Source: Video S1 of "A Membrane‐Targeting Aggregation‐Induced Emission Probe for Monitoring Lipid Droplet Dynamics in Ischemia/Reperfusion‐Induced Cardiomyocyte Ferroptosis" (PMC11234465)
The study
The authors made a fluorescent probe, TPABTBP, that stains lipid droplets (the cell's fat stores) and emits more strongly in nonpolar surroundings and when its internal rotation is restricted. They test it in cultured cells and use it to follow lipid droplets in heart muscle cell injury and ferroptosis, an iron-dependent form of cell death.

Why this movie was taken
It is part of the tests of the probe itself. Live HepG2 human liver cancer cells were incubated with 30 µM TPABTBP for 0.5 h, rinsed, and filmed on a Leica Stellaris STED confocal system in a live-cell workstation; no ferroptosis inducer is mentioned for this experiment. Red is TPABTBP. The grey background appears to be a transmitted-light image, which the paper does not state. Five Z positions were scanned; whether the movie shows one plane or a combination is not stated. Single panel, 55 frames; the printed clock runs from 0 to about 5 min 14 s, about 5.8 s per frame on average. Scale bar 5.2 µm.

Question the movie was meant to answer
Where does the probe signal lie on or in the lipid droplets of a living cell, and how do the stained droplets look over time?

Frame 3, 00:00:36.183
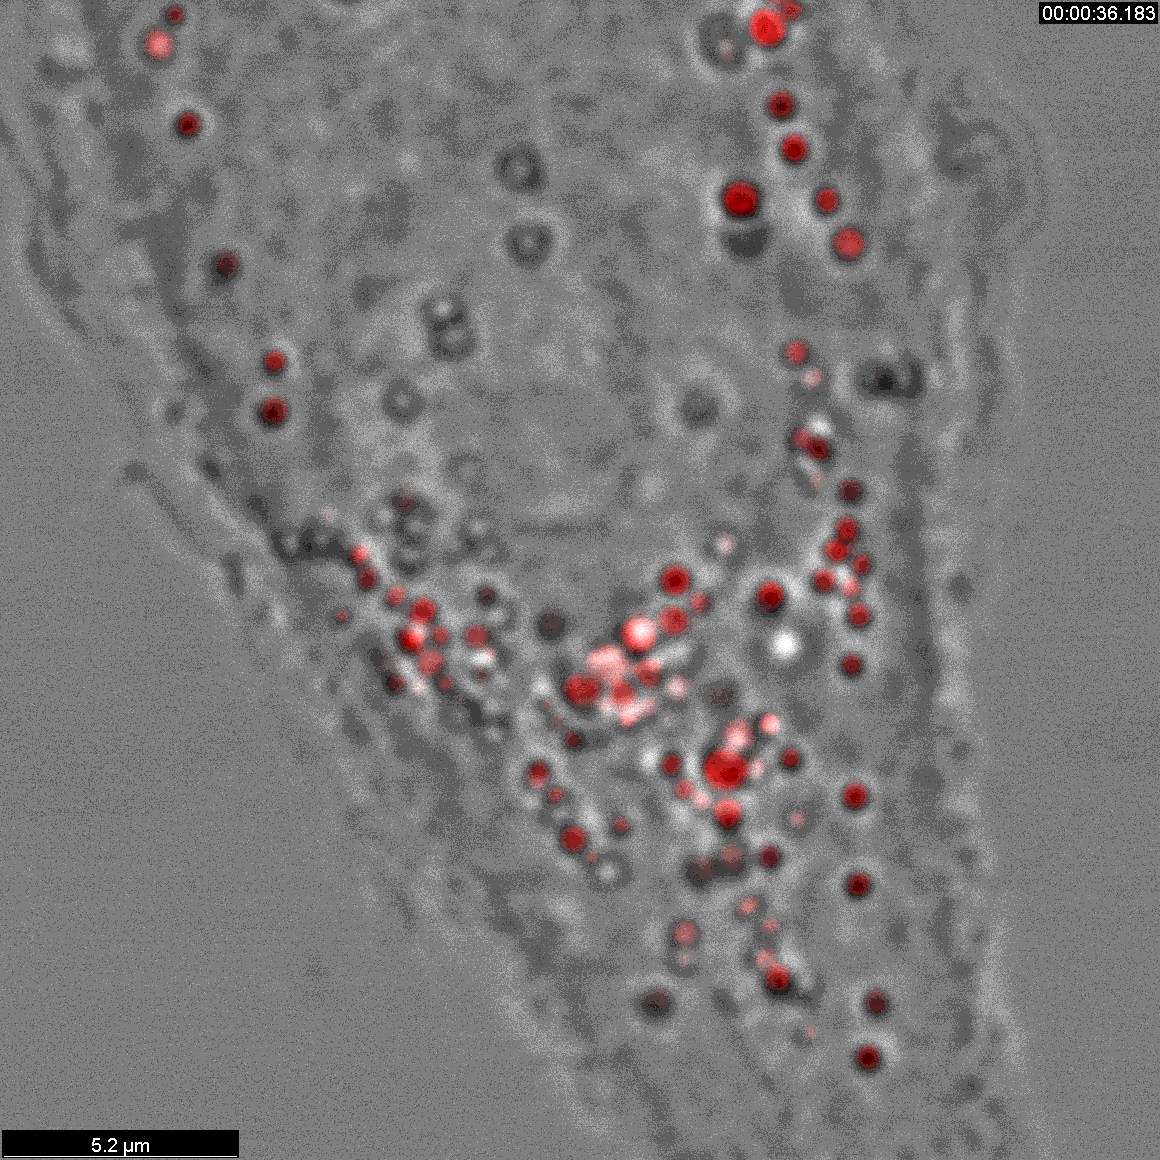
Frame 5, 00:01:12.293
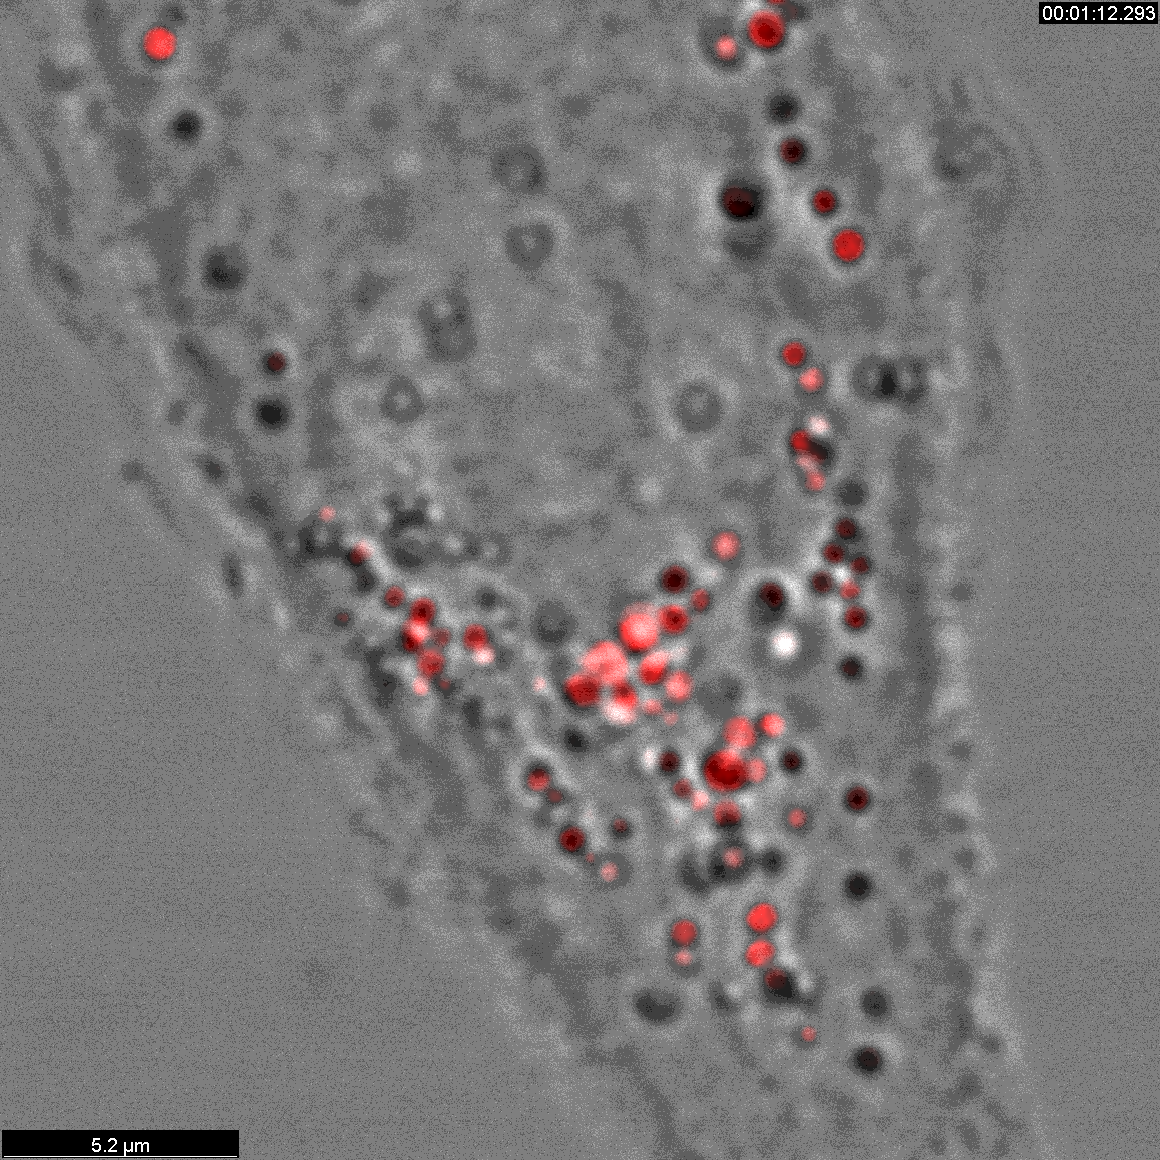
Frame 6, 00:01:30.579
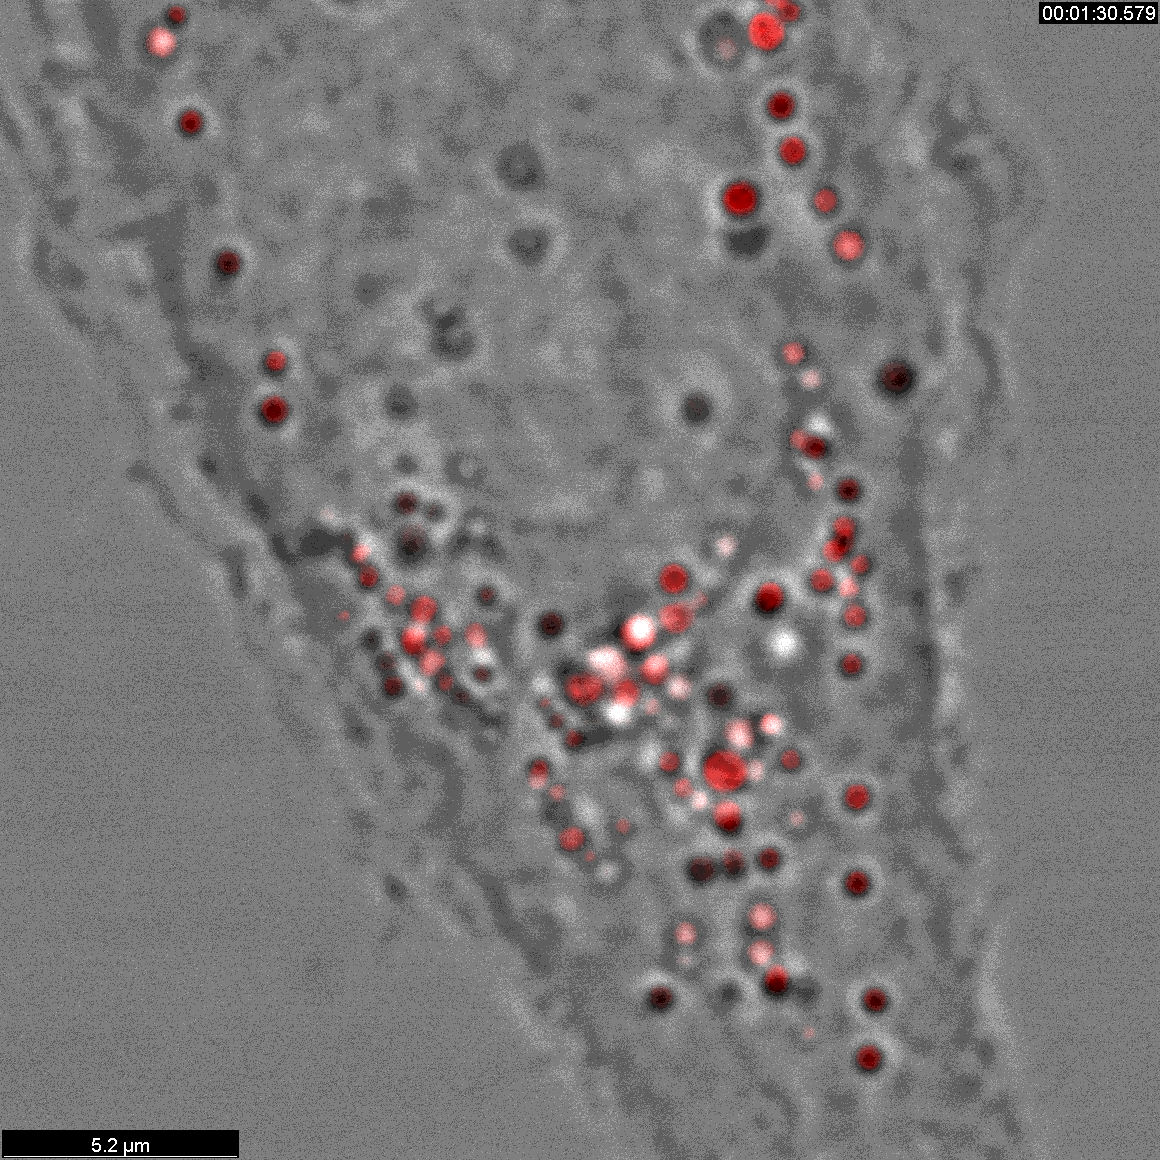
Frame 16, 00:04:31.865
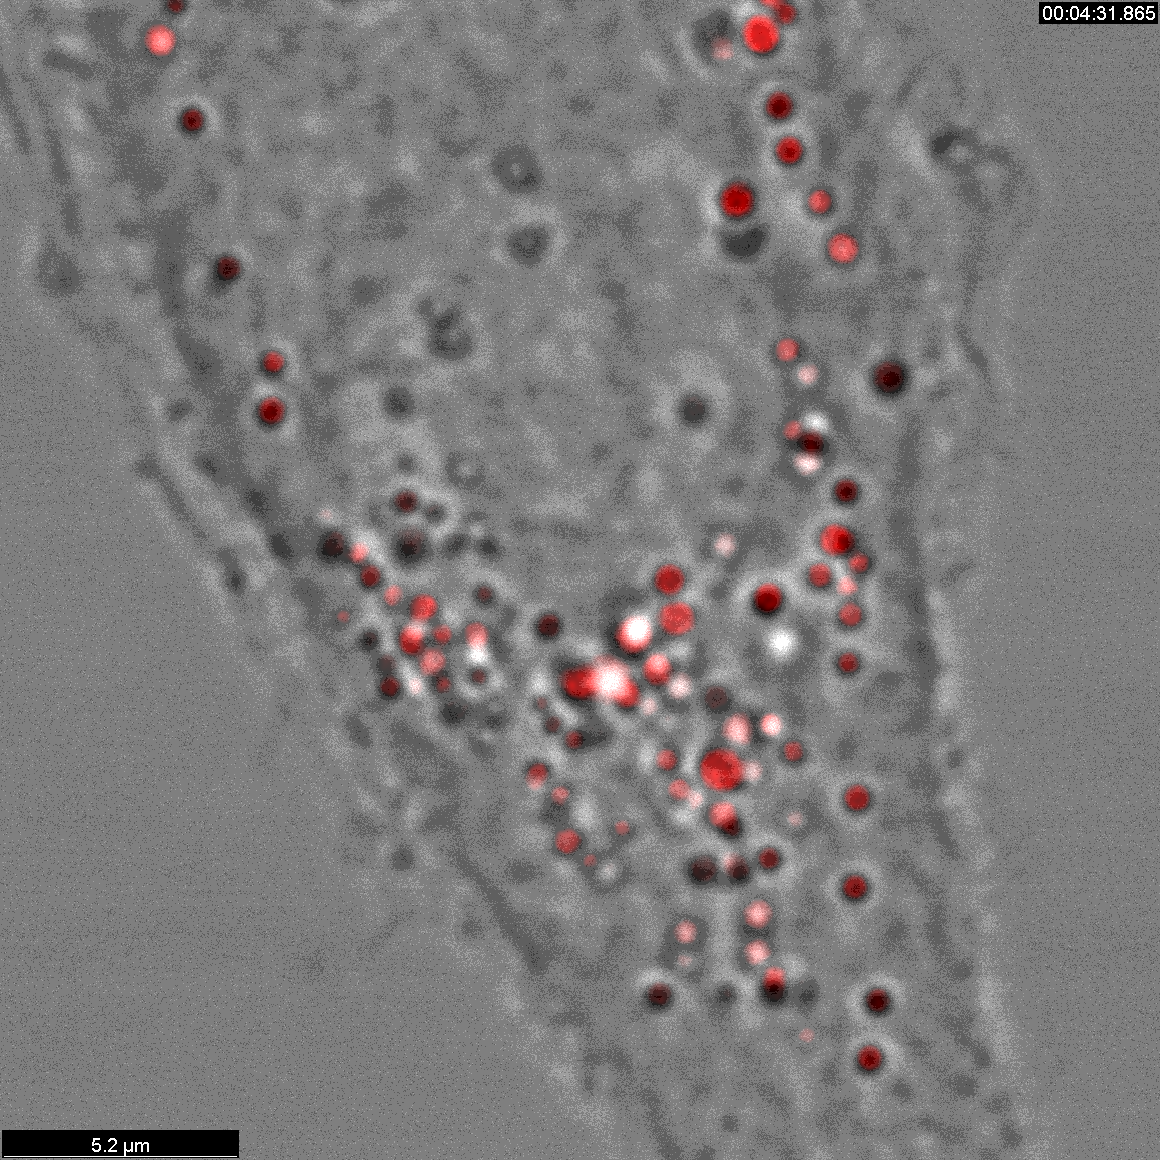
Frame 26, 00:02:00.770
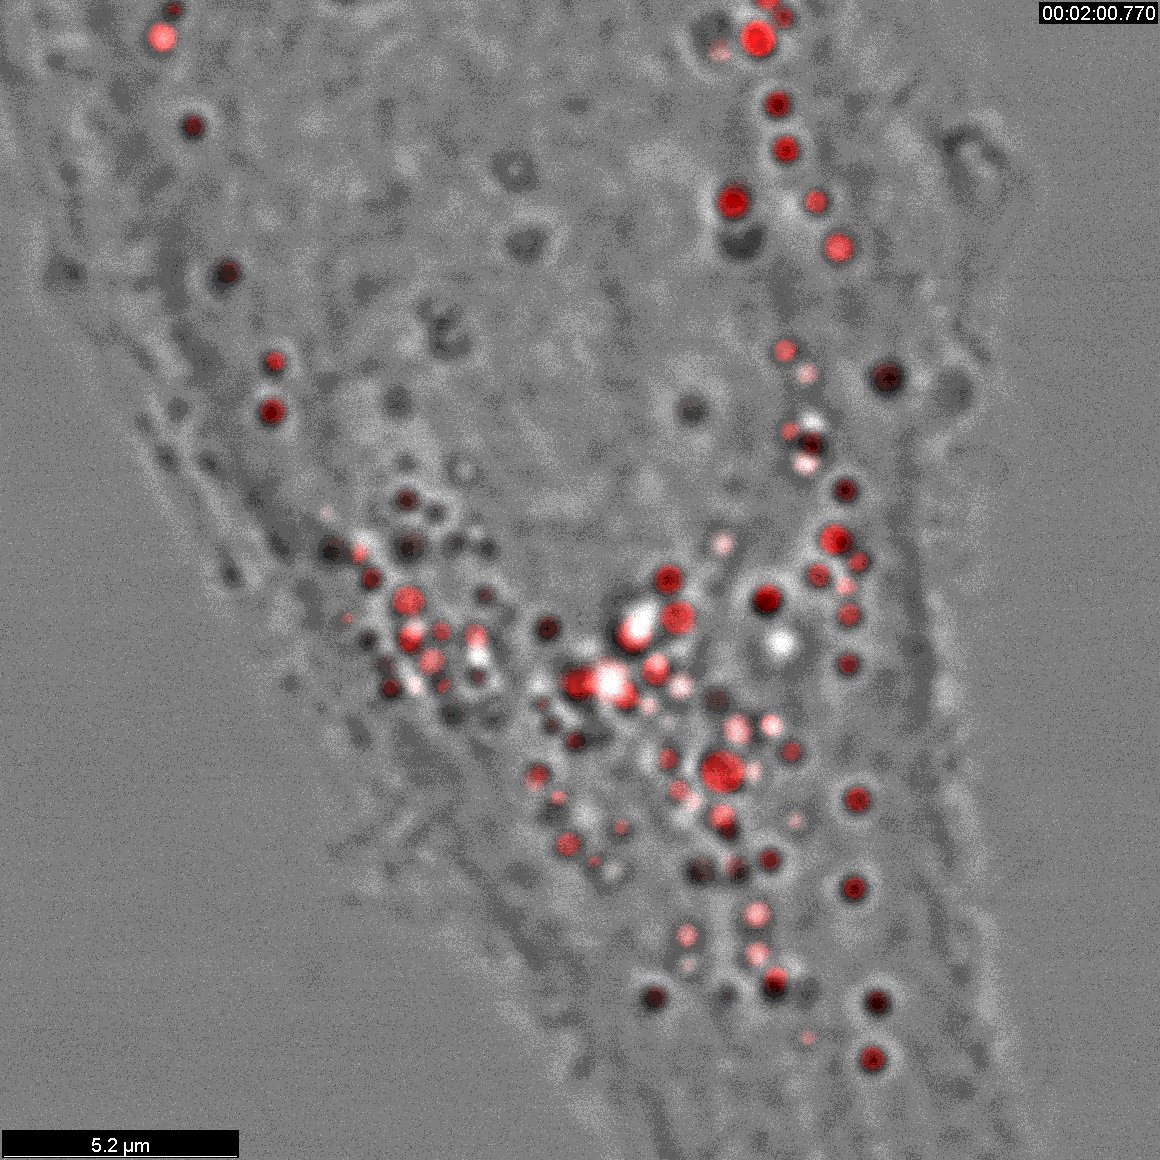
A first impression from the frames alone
About ten lipid droplet mergers in about 5.5 min in a cell given no stated lipid or death stimulus. Seen: touching stained droplets are repeatedly replaced by one round stained disc that persists through later depth cycles. Examples are the lower string (four to two by frame 5), the marginal pair (by frame 6), the flank pair (frame 16), the upper central pair (by frame 41) and the largest droplet with its lower neighbour (frames 43-45). In the best-measured cases the product size fits the summed volumes. Early mergers mostly involve small droplets, and several late ones involve the largest. Known: resting droplets are normally protected from coalescence by their phospholipid monolayer and coat, and slow protein-mediated lipid transfer would shrink one partner gradually. Inference: the monolayers are unusually fusion-prone here. 30 µM of a lipophilic probe, the imaging light, or both could cause this, as could the unperturbed state of this cell. If so, the probe or its illumination may alter the structures it reports on, which matters for its use in ferroptosis.

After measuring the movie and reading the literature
Dye-stained fat droplets keep merging during imaging
In one liver cancer cell stained with a new fat-droplet dye, ten pairs of fat droplets were seen to fuse abruptly into single round droplets in about five and a half minutes; earlier work saw no such fusion in untreated fibroblasts, but whether the dye, the light, the handling or this cell itself is the cause was not tested.

The cause of what follows could not be tested: there is no unstained, dark or low-dose control, no second movie, and only one cell.

Lipid droplets normally keep apart because a phospholipid monolayer and coat proteins cover them. In this HepG2 cell stained with 30 µM TPABTBP, I saw ten clear mergers, scored by eye; three more in crowded places are probable.

What is seen is coalescence. Two discs become one round disc within about one or two planes, and the product stays single through later depth cycles. In 6 of 6 measured events it is larger than the larger parent: 583 and 681 nm gave about 845 nm, 875 and 548 nm about 940 nm. Volumes match exactly in only one; four are 1.17-1.4 times too large and one about twice. Bystanders show that single-plane sizing scatters by up to 20% in volume, which covers some of this, not all. Most telling are three frames caught midway. In frames 18 and 48 red still shows two droplets while transmitted light shows one body, and in frame 43 one partner is cut off part-way down the scan. Neither depth overlap nor gradual lipid transfer does this.

The printed clock is scrambled, but its 55 stamps sort into steps of about 6 s, and image content is continuous in file order. The 5.5 min duration therefore holds, by inference. The rate is about two mergers per minute among roughly 100 droplets.

Is that unusual? Untreated fibroblasts showed no unequivocal fusion in 5-30 min, while high doses of hydrophobic drugs triggered fusion, most often complete within 10 s. Another dye paper noted fusion in bleached areas and blamed the laser. HepG2 droplets appear to fuse under propranolol with fatty acids. I found no baseline for unstained HepG2, so normal behaviour of this cell stays a serious rival, about 40%. Mergers are present from the first stack and do not speed up (six in frames 1-19, four in frames 38-50), which speaks against light damage accumulating during filming. Serum-free staining and PBS are further untested causes.

The source paper does not mention fusion in the passages searched, and the figures opened (4, S16, S21, S22, S30, S31) show none that could be scored. It uses the video to claim hollow rings, although the five droplets profiled look filled or flat.

The observation is confirmed; a fusion-prone state is plausible; the cause is open. It is a new case of a known kind: droplet counts taken with this probe deserve a fusion check under the same dose and light.

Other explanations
1. Droplets overlapping in depth or moving out of focus (about 3% for the set; higher for the three crowded events). FOR: only five planes, unknown step. AGAINST: products exceed the larger parent in 6 of 6 measured and do not separate again; transmitted light shows one body.
2. Slow CIDE-type lipid transfer (under 3%). FOR: exists in lipid-storing cells (established knowledge). AGAINST: measured partners keep roughly their size until the event and then vanish within about 6-12 s.
3. Spliced or shuffled frames (under 3%). FOR: the clock is shuffled. AGAINST: image content is continuous in file order and mid-merger frames exist.
4. Normal behaviour of this HepG2 cell (about 40%). FOR: apparent fusion is described in hepatoma cells, after fatty acids or propranolol; one cell, chosen for filming; I found no baseline rate for unstained HepG2. AGAINST: none in untreated fibroblasts over 5-30 min.
5. Dye as a fusogen in the dark, against light-driven damage, against handling stress: not separable here. Onset in the first stack does not tell them apart, because illumination before the movie is unknown.

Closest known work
Nearest: PMC3009727 (opened, passages). No unequivocal fusion in untreated fibroblasts over 5-30 min; 50-200 µM H-89, ML-7, propranolol or SR 59230A trigger fusion; about 73-75% round within 10 s; volume conserved. Same: abrupt, persistent fusion with a hydrophobic agent present. Differs: cell types, agents, and a no-agent control, which is missing here.
PMC11672300 (opened, passages). Droplet-droplet fusion in bleached areas with droplet dyes in HeLa, attributed to intense laser perturbation. Same: dye plus scanning light. Differs: 2 µM, repeated bleaching, not quantified in the passages read.
PMC6295111 (opened, passages). Apparent fusion in hepatoma cells after fatty acids, and in HepG2 with 200 µM propranolol. Differs: lipid load and fusogen.
PMC9800742 (opened, passages). Cites STED imaging of nascent droplet fusion with another dye.
PMC5457427 and PMC12692553: abstracts only.
Left as new: only that mergers at about two per minute occur in one HepG2 cell under TPABTBP imaging with no stated fusogen, lipid load or death stimulus.

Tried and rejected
Printed clock as true order: rejected by image continuity and persistent mergers. Depth overlap as the general explanation: rejected by product size in 6 of 6, persistence and transmitted light. A rising merger rate from accumulated light: not seen (six in frames 1-19, none clear in 20-37, four in 38-50). Exact volume conservation: fails in 5 of 6 with my sizing. Blob count as a merger counter: too noisy, with three upward steps and dimming in the last stack, so the event list rests on viewing. Automatic contact counting found only 1-7 touching pairs per stack and misses clusters, so no rate per contact is given. The parents of the lower pair in the string could not be segmented, and three other events were not sized. Not run: blinded scoring, time-reversed control, unstained, dark or dose controls (no data for the last three).

